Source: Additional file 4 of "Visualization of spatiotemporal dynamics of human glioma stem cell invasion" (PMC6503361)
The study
The authors implant patient-derived human glioma stem cells (line hG008) or U87 glioblastoma cells into the brains of nude mice, then follow the cells by time-lapse imaging of living brain slices and 3D imaging of cleared brains.

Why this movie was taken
It is one of a set comparing hG008 cells in different brain areas; the caption gives this one as the cortical area (no area label in the frames). hG008 cells were implanted in the right striatum; 45 days later the brain was cut into 200 µm slices and cultured. Green is Venus, fused to firefly luciferase and expressed by the implanted cells; host tissue is unlabelled. Single panel, confocal, one image every 20 min. The caption says 144 h, but the printed clock runs from 0 to about 70 h between the first and last usable frames; whether it restarts is unclear. The scale bar is unlabelled here (100 µm in the related figure).

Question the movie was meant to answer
How are the hG008 cells distributed in the cortical area, and how, if at all, do they move, change shape or divide over time?

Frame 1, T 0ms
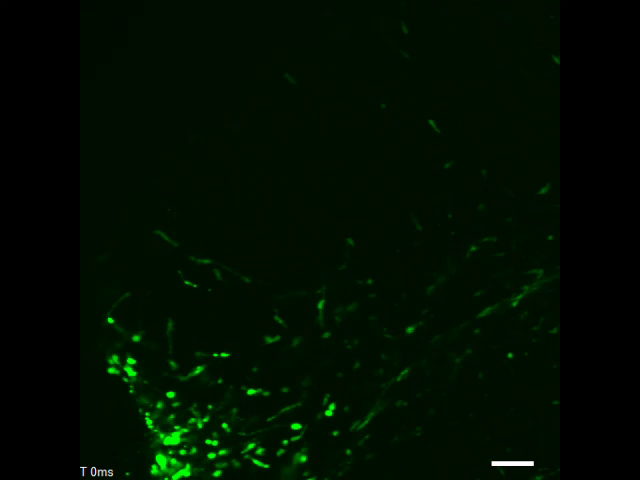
These are human hG008 glioma stem cells that have spread through living mouse brain, where the nude host lacks the T cells that would reject them. Only the implanted cells carry Venus, so the neurons, glia, vessels and axon tracts they move among are unseen. In other work, infiltrating glioma cells extend a leading process, pull the nucleus after it in bursts, and follow axon bundles or vessels, often rounding up to divide. The slice culture tests whether the cells here do any of this.

Forty-five days after striatal implantation, the population is already widely dispersed. Cells are packed into a bright cluster at one edge of the field and thin out into scattered individuals up to about a millimetre away, if the bar is 100 µm. Many dispersed cells are spindle-shaped, some with a long thin process, as expected of migratory cells. On one flank, elongated cells align in a long oblique band, probably guided by a fibre tract or vessel; those in the sparse region beyond the cluster point in more varied directions. Rounder cells dominate in and near the cluster; they could be resting, preparing to divide, dying, or spindles seen end-on. One frame cannot show which cells are moving.

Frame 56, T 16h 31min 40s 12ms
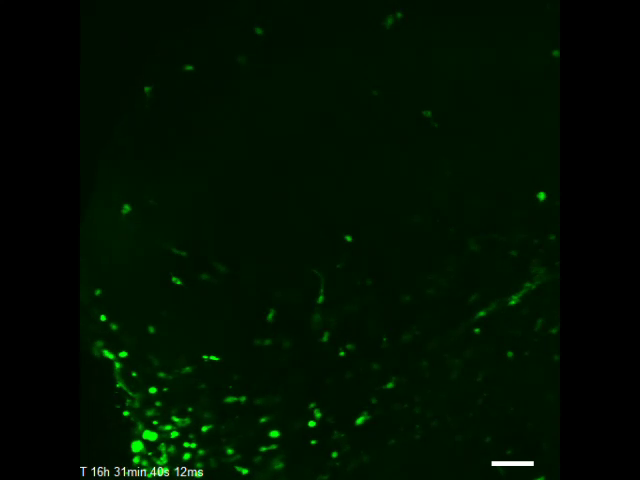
Many of the glioma cells are giving up their spindle shape, and I see little sustained migration. Isolated spindles beyond the cluster shorten and round within about 8-10 h, as do several along the oblique flank, while the far end of that band keeps its elongated cells in place. Retracting processes could mean a pause, preparation for division, or stress from slicing; no cell clearly splits, so I favour pausing or stress. Retraction is not universal: one cell above the cluster first compacts, then grows a thin curved process roughly a cell length or more beyond its body, which barely advances. Cells at the cluster's outer edge also become a stretched strand.

Most displacement is shared by neighbours, with the cluster and the sparse region shifting outward while the far flank stays put, so the slice is probably spreading or flattening. Focus change could likewise explain cells fading or newly appearing.

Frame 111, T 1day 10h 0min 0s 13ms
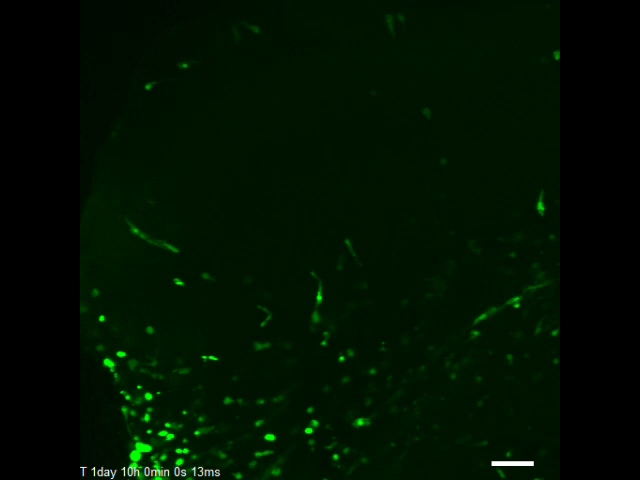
Several isolated glioma cells that had rounded up are active again, so for these cells the rounding was a reversible pause, not lasting damage. The compact cell farthest out above the cluster sends a process inward by about 19-21 h, along the line of a spindle that already lay there. By 22 h this spindle and a branched process beyond it join into one strand well over 100 µm long (if the bar is 100 µm), so the strand holds at least two cells end to end. From about 24 h its inner end draws back by roughly 80 µm, while the outer body advances only about 35 µm.

On the far flank, a round cell sends out a process around 22 h, stretches along it, then compacts by 28 h about 25 µm farther on. Nearby cells barely shift, so this looks like a real step, consistent with a nucleus following a leading process. By 34 h it points a process back the other way.

Other cells bend, or extend and retract processes almost in place, probably probing for a path. Cluster cells stay mostly rounded and drift together, while their edge strand thins and becomes beaded. No division is clear.

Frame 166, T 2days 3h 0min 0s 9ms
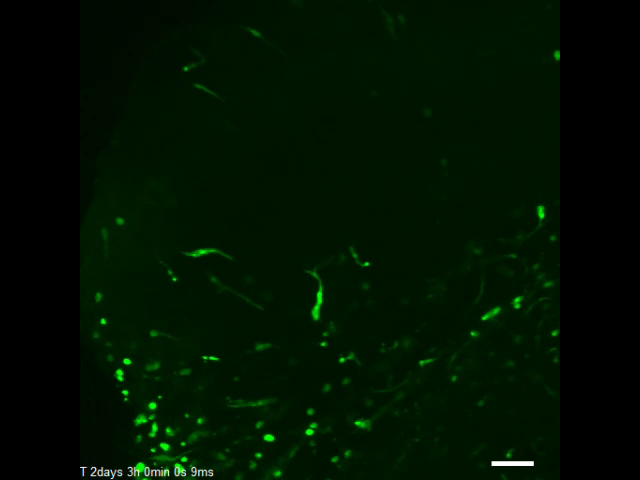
Sustained migration is now clear in some glioma cells, so the earlier picture of little migration no longer holds for all of them. At the sparse, far edge, a compact cell extends a process inward and its body follows, covering roughly 110-130 µm in 17 h (if the bar is 100 µm), about 7 µm/h, while the cell beside it stays put and only branches a process. Tissue drift cannot explain that difference.

The long strand above the cluster separates by about 42 h: its inner spindle glides on inward by roughly 85-100 µm, and a dimmer outer part stays behind and rounds up. Two cells had already joined to make this strand, so this is two cells in line coming apart, not a division.

Other cells extend without advancing. One process spans over 100 µm, and a row of rounded cells near the cluster merges into a streak, probably elongating along a shared, unseen track. On the far flank, one cell swaps its process to the opposite end, and fine curved processes appear. The cluster still mostly drifts.

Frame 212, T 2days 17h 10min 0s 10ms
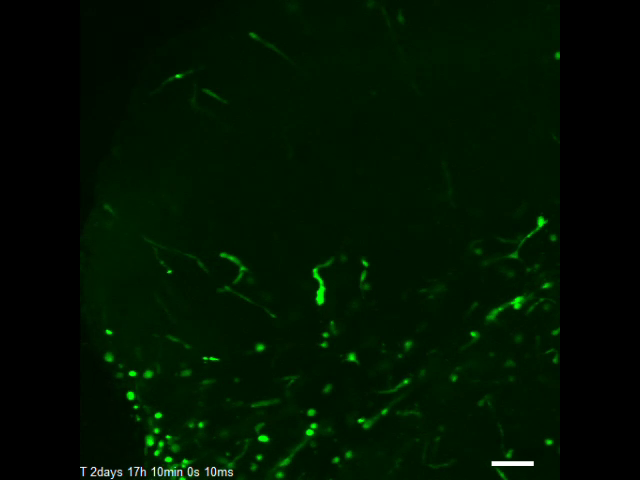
One glioma cell has probably divided, while others switch from probing to travelling. In the sparse region beside the thick central cell, a small spindle withdraws its process by about 55 h, briefly puts out and retracts a short one, and is a smooth sphere by 59-60 h. It elongates from about 61 h and appears as two bodies by 63-64 h, with a clear gap by 64.5 h and about 30 µm (if the bar is 100 µm) between them. Each holds close to half the sphere's Venus, with the total nearly unchanged, as expected when cytoplasm is shared between daughters. Chromosomes are unlabelled, so an unresolved overlapping cell is not excluded.

The brightest spindle above the cluster draws its rear in by about 80-90 µm, while its front turns sharply and forks by about 58 h, probably testing two routes. The paler spindle beneath it extends its tip along a straight path and branches at the rear.

Near the slice margin, a rounded cell is replaced by a thin strand well over 100 µm long by 58 h, though a rear process of the paler spindle may complete part of it. The thick central cell moves about 35 µm toward its curved process while nearby round cells barely shift, consistent with a nucleus being pulled forward. The cluster's edge still drifts collectively.

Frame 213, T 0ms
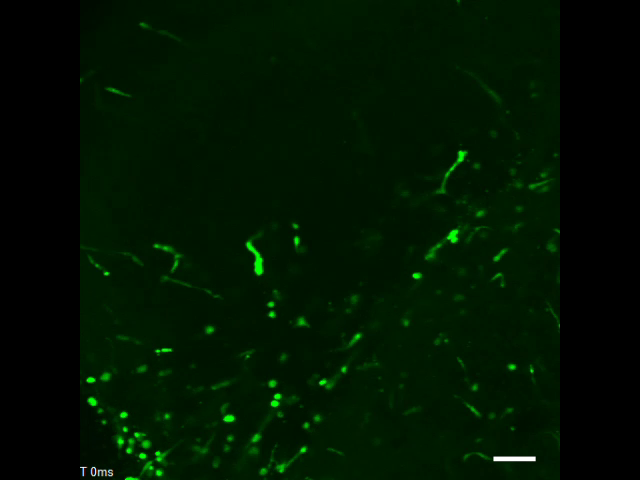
These glioma cells have barely changed, although almost every cell sits somewhere new. The whole population has rotated by roughly 11° and shifted as one rigid unit, and the clock has returned to zero. The slice was therefore probably repositioned and a second recording begun, perhaps after a medium change; the striatal movie of the same set restarts at the same point. None of this shared displacement is migration.

Once it is allowed for, the two probable daughter cells are still there, apart and within about 10 µm of their expected places. The forked spindle keeps its sharp bend and both arms, the thick central cell keeps its curved process, and the paler spindle beneath the fork has moved little. Spindles earlier covering about 7 µm/h would soon leave such positions, so the unseen gap was probably short, or these cells paused.

Small changes remain: one rounded cell on the oblique flank has lost its trailing process, and the branched cell beyond it shows fainter side branches, consistent with retraction or a focus change. Spindles and round cells along the far flank mostly entered with the new field. No new division is visible.

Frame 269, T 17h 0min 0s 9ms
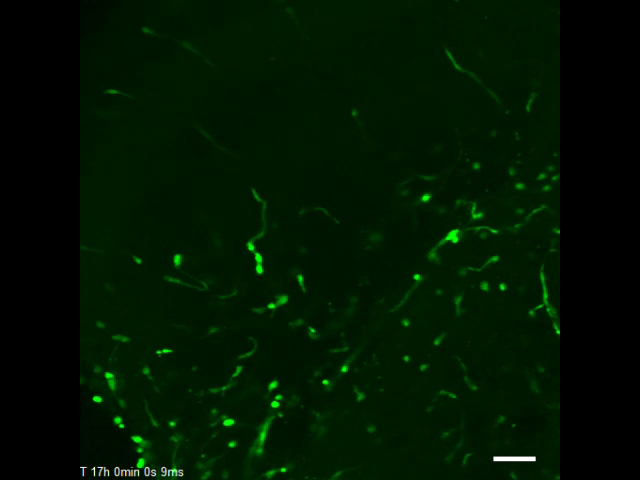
Migration continues, different glioma cells are in different phases of the same step, and the probable daughter cells now behave independently. The inner daughter sends a process toward the cluster, and its body follows by about 95 µm (if the bar is 100 µm), mostly between 7 and 13 h. The outer one fades from about 4 h, and a faint cell at its place then grows a curved process of over 100 µm by 17 h, probably the same cell lying deeper.

The bright spindle at the middle of the far flank steps most clearly: its thick rear moves down its leading process and compacts, carrying the body about 135 µm in 17 h, somewhat faster in the first 8 h. The thick cell just behind it stays put, so this is not tissue drift; the likely driver is myosin contraction pushing the nucleus forward.

Other cells extend while their bodies stay. The bent central cell becomes lobed and gains a process of over 100 µm, mostly between 11 and 14 h, and a round cell grows a tail of similar length. The forked spindle withdraws its outer arm and rounds up.

Near the cluster, an elongating cell appears as two pieces by 14 h, but two round cells and a dimmer one already lay together there, so they are most likely overlapping neighbours parting. The cluster edge slides together, so that is probably slice movement.

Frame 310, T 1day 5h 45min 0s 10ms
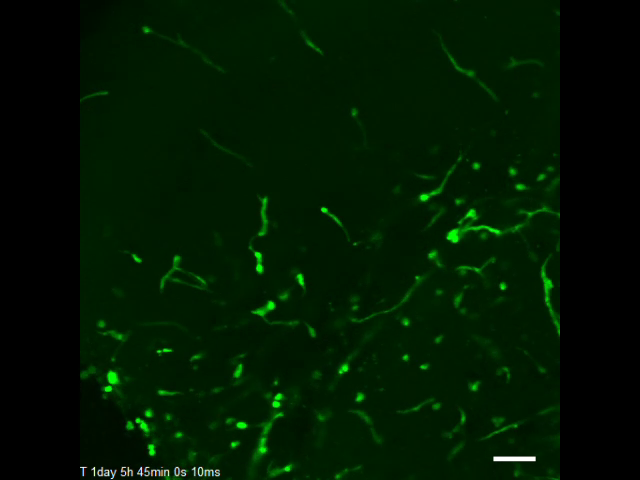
The central glioma cell gives rise to a departing spindle, while rounding again proves to be a reversible pause. The central cell's front lobe stays compact until about 20 h, then by 23 h slides roughly 30 µm into its long process and leaves two rear lobes in place, joined to it by only a thin thread. This looks like a nucleus entering its leading process, but the lobes could equally be cells that lay end to end.

The forked spindle that had rounded up stays compact until about 23 h, then by 25.5 h sends out a thick, roughly 80 µm process (if the bar is 100 µm) in a new direction as its body thins. The paler spindle beneath it hardly moves, so tissue drift cannot explain this.

The round cell with a tail thickens along that tail, then within about 2.5 h gains over 100 µm of fine process, though part may have come into focus or belong to a neighbour. A long far-edge strand draws in its inner arm until about 27 h and regrows it along nearly the same line by 29 h, suggesting a persistent, unseen track; its two thickenings may be two cells.

Venus-labelled area has risen by more than 40% since 17 h, as cells grow brighter and longer or come into focus. Cells at the cluster edge drift together, and no division is clear.

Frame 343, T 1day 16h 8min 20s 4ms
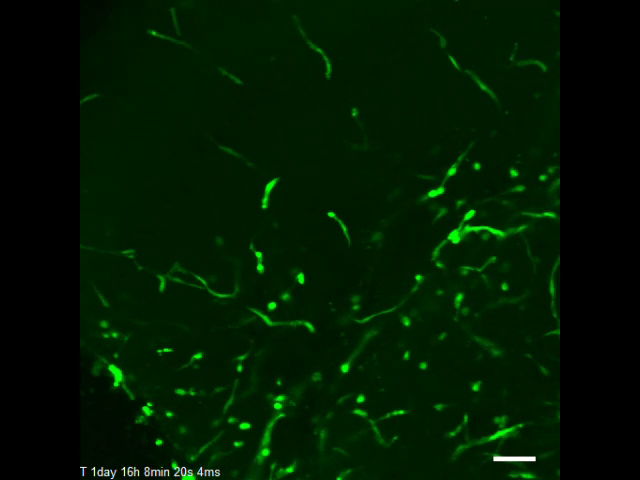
The glioma cells are still stepping, and several long strands now resolve into cells parting. The spindle that left the central cell completes a step away from the cluster: its front advances early, within about 1.5 h, then its rear draws in over roughly 9 h, for about 60 µm overall (if the bar is 100 µm). The bilobed remainder of the central cell stays put, so the slice is not simply drifting; a faint thread between them thins to the limit of visibility. A far-edge spindle glides inward by about 50 µm.

The formerly forked, now branched cell loses its thick knob by about 35 h, and a curved process then appears beyond one of its branches. Its body may have flowed into that branch, but a separate small cell lies where the process hooks, so the process may be largely the neighbour's. Beside it, another cell sends a fine process outward for over 100 µm.

A far-edge strand parts from about 33 h and its inner piece moves inward as a separate spindle. Near the cluster, a strand leaves a small round piece behind. Without clear mitotic rounding, I favour overlapping cells separating over division. Venus-labelled area continues to rise.

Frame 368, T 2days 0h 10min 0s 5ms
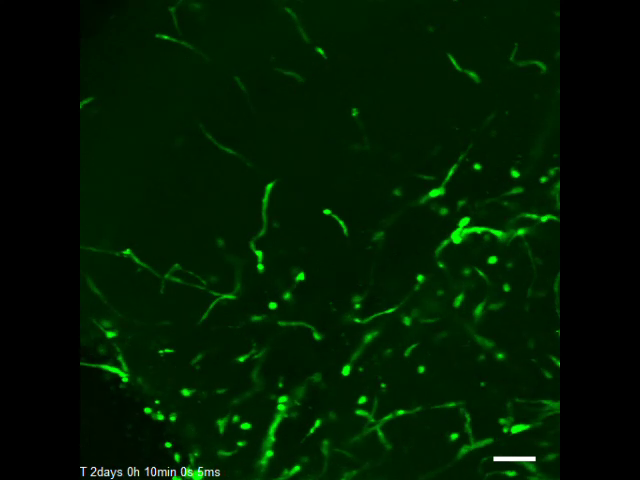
Several glioma cells are reversing or redirecting, so their stepping is exploratory, with no common direction. The spindle that left the central cell keeps its outer end in place but, between about 42.5 and 44 h, gains roughly 90 µm of process back toward the bilobed remainder (if the bar is 100 µm), almost retracing its last step. It follows the line of the old thread, so a surviving link or shared track probably guides it. The bilobed cell stays put, though it may contribute part of the link.

The far-edge strand sheds its inner part at about 43.5 h, which slides inward as a separate, fainter cell; the compact part left behind extends outward by about 44.5 h. Near the slice margin, another strand bends and parts, and its inner piece turns aside and moves off, probably two cells separating. A spindle beyond the cluster withdraws its rear by about 70-80 µm between 45 and 47 h while its front advances only slightly.

The hooked tip detaches from the branched cell by 41.5 h and grows its own process, so it was a neighbour. No division is clear.

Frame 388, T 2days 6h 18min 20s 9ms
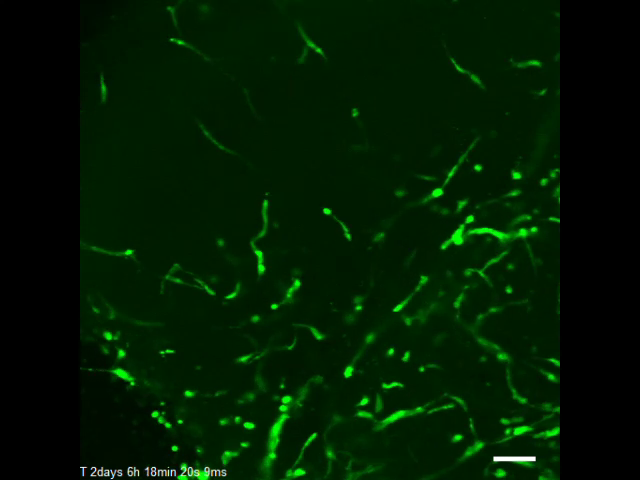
Several glioma cells are shortening at the rear or restarting from a rounded pause, and one shows how abrupt retraction can be. The beaded spindle on the near side of the far flank keeps its rounded end almost fixed while the other end draws in by about 95 µm (if the bar is 100 µm), roughly half of it in the last hour. That burst suggests adhesions letting go under contractile tension. The spindle that left the central cell now withdraws its outer end by about 50 µm, continuing its reversal toward the bilobed remainder.

At the far edge, the small cell that had turned aside compacts, then at about 53 h is joined by a new process to the spindle it had left and slides up against it. Nearby on the flank, a round cell elongates within 2-3 h to meet a neighbour, a dim spindle grows a process of over 100 µm, and another process turns sharply and advances toward a rounded cell, perhaps along a shared track. The hooked cell withdraws its long lower arm by about 51-53 h and compacts, ending clearly separate from the branched cell.

One cell rounds and appears paired by about 53 h, but a faint neighbour already lay there, so division is not established.

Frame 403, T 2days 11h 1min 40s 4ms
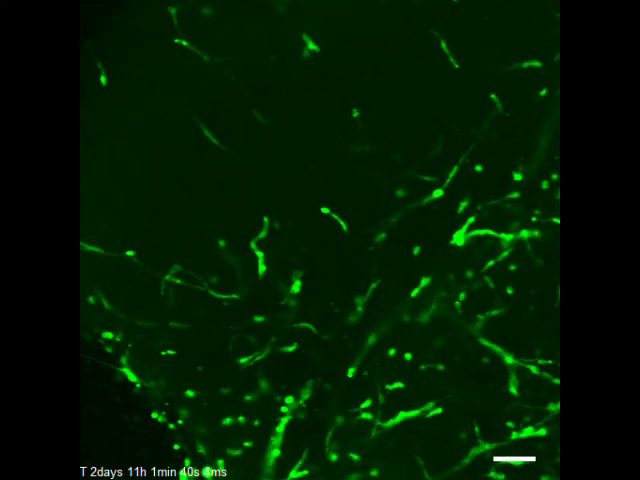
Retraction dominates in these glioma cells now, and several processes extended earlier prove to be abandoned probes. On the far flank, the long curved process linking two elongated cells breaks contact within about half an hour around 55.5 h. The rest of the bend is gone by about 57 h, leaving short, straight ends, consistent with release under tension. The spindle that had left the central cell draws its outer end back by a further 40-50 µm (if the bar is 100 µm) until it and the bilobed remainder form one compact, bent body, so its whole excursion is reversed; the base barely moves. At the far edge, the spindle and the small cell lying against it both shorten into a compact Y.

A far-edge strand parts by about 56.5 h, and its two pieces travel opposite ways along almost the same line, some 50-70 µm each. Two thickenings were already present and no rounding came first, so I favour two cells sharing a track over division.

Other cells still extend: a rounded one sends out a process, and fine processes converge on a flank cell, whose lower arm shortens. The hooked cell stretches back to touch or overlap its branched neighbour.

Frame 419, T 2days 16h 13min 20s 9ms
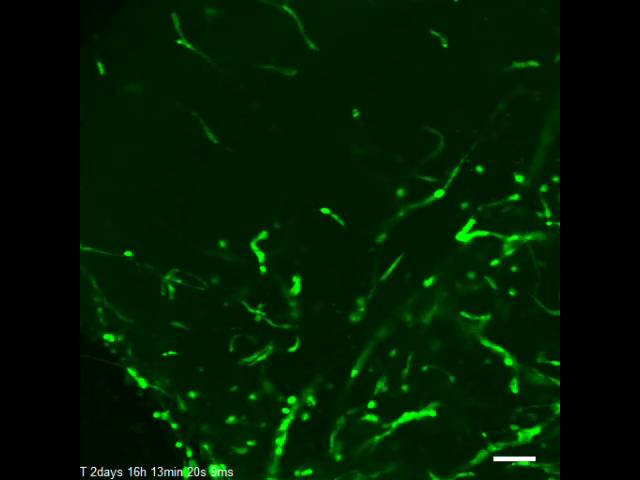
Glioma cells re-extend and part company, so the compaction seen earlier again looks like a pause before a new route is tried. The two cells that made up the compact Y at the far edge separate: one sends a long process outward from about 61 h, while the other, its lower part, comes free by about 62-64 h and turns aside as its own spindle. They came together as separate cells, so this is parting after contact, not division.

The hooked cell releases its branched neighbour and is compact by about 60.5 h, then pushes a new process toward the cluster and draws its rear after it, meeting or crossing processes from other cells. Beyond the cluster, a spindle leaves two rounded cells that stay put and glides roughly 60 µm outward (if the bar is 100 µm), a real step.

On the far flank, a round cell becomes a thin spindle by 63 h, and a compact cell swings into line with its bipolar neighbour.

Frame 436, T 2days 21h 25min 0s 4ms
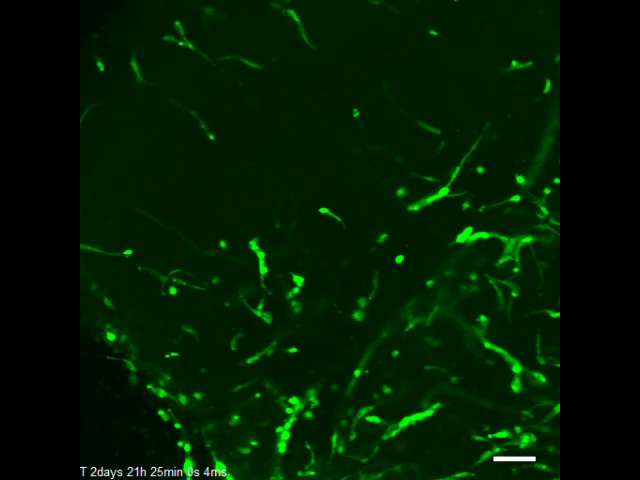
These glioma cells keep stepping, with rear retraction and fast release prominent and no shared direction. In the sparse cortex, one spindle glides steadily outward by about 85 µm in 5 h (if the bar is 100 µm), roughly 16 µm/h, while the branched cell ahead stays put, so this is real migration. A nearby hooked cell straightens late, after about 68 h, and ends with a fine process pointing away from the far flank, probably a change of leading end.

On the far flank, the beaded spindle withdraws its inner arm into a stout stub and straightens its outer process. A thin spindle shortens progressively into a round cell, and a two-armed cell compacts within about 3 h. Neither splits, so pausing fits better than division so far. A process linking two flank cells over more than 150 µm by about 67.5 h is interrupted by 69.4 h, another rapid release. The bent central cell straightens and extends toward the hooked cell by the cluster, which draws in one arm.

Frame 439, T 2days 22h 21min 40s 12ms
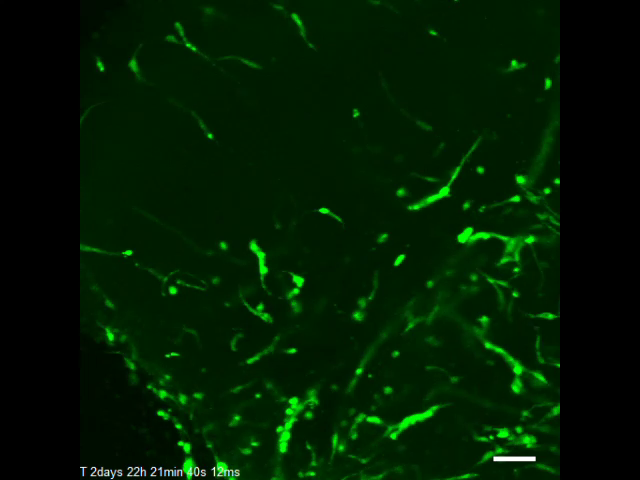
The glioma cells are still stepping as the recording ends, and a recently altered polarity now appears to carry a body forward. The spindle whose fine process came to point away from the far flank draws in its rear by about 20 µm (if the bar is 100 µm) and advances along that process, while the round cells near it stay put. If it is the hooked cell I described, this supports a change of leading end. Another cell moves in from beyond the far flank by about 20 µm behind its process.

Elsewhere, the beaded spindle shortens its outer process by about 35-40 µm and loses a side branch.

A compact round cell on the near side of the flank becomes a smooth oblong in the last half hour. Rounding followed by elongation could mean early division, but I see no furrow or separated daughters, so resuming a spindle shape fits equally well. No completed division is clear. The fast glide seen in the sparse cortex has nearly stopped.

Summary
Human glioma stem cells explore living mouse brain by repeating a flexible cycle: they extend a process, sometimes carry the body along it, draw in the rear, round up and try again. At first, dispersed spindles surround a dense cluster. By about 16 h many have rounded, but by 25-34 h several re-extend, so for them rounding was a pause. Clear migration appears by 48 h, when one cell moves roughly 110-130 µm in 17 h (if the bar is 100 µm). By 65 h spindles are turning and forking, and one rounded cell has probably divided in two.

The clock then restarts and the field rotates by about 11°, probably because the slice was repositioned; the two recordings together cover about 135 h. In the second, a flank cell advances about 135 µm in 17 h. A spindle leaves the central cell by 24 h, steps outward by 40 h, then reaches back and is drawn in again by 59 h. Venus-labelled area rises nearly threefold over this recording, from about 2.5% to 7% of the field, while a static bright object dims, so a gain change is not the cause; brighter, longer or more numerous cells, or more of them in focus, could be. Stepping continues to 70 h. Myosin-driven body movement and guidance by fibres or vessels are likely, but neither is labelled.

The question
Largely answered for movement and shape. In the cortical area, hG008 cells form a cluster, scattered individuals and an oblique flank of partly aligned cells (first frame). Individuals elongate, branch, bend, round, reverse and travel while neighbours stay put (first recording 31-65 h; second 0-17 h and 64-70 h). They share no obvious direction, and many probe without advancing; cluster movement is mostly slice drift. Division is rare but probable in one cell (first recording, 55-65 h). The candidate at 11-14 h of the second recording is best explained by neighbours parting; those at 53 h and at the end remain unresolved. Without a matched comparison, the movie cannot establish cortex-specific behaviour.

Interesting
1. One small cell withdraws its process, becomes a sphere by 59-60 h of the first recording and is two bodies by 64 h, each with close to half its Venus. One then migrates about 95 µm; the other fades and probably grows a long process. I am fairly confident this is a division between migratory phases. A nuclear reporter would settle it.

2. Some processes release abruptly. A long flank link breaks within about half an hour near 55.5 h of the second recording, suggesting tension and adhesion failure. I am moderately sure of the release, unsure of its cause. Image every 1-2 min with adhesion and myosin reporters, with and without blebbistatin.

3. Cells reuse routes and rejoin. The central spindle returns along the line it left by, and a far-edge cell leaves a neighbour, touches it again at about 53 h and leaves again by 64 h. Persistent axons, vessels, matrix or membrane threads could guide them. In other slices, U251 glioma cells preferred vessels over white-matter tracts, with 44% following no vessel closely (PMC6818150). I am moderately confident. Label vessels and axons, and mark tumour cells in several colours.

4. Near the cluster, a smooth, thick streak at 29-59 h of the second recording appears as a file of rounded bodies by 70 h. Cells on one track may have rounded together, divided or died, or focus may have changed. My confidence is low. Use cell-cycle reporters, a death dye and z-stacks.

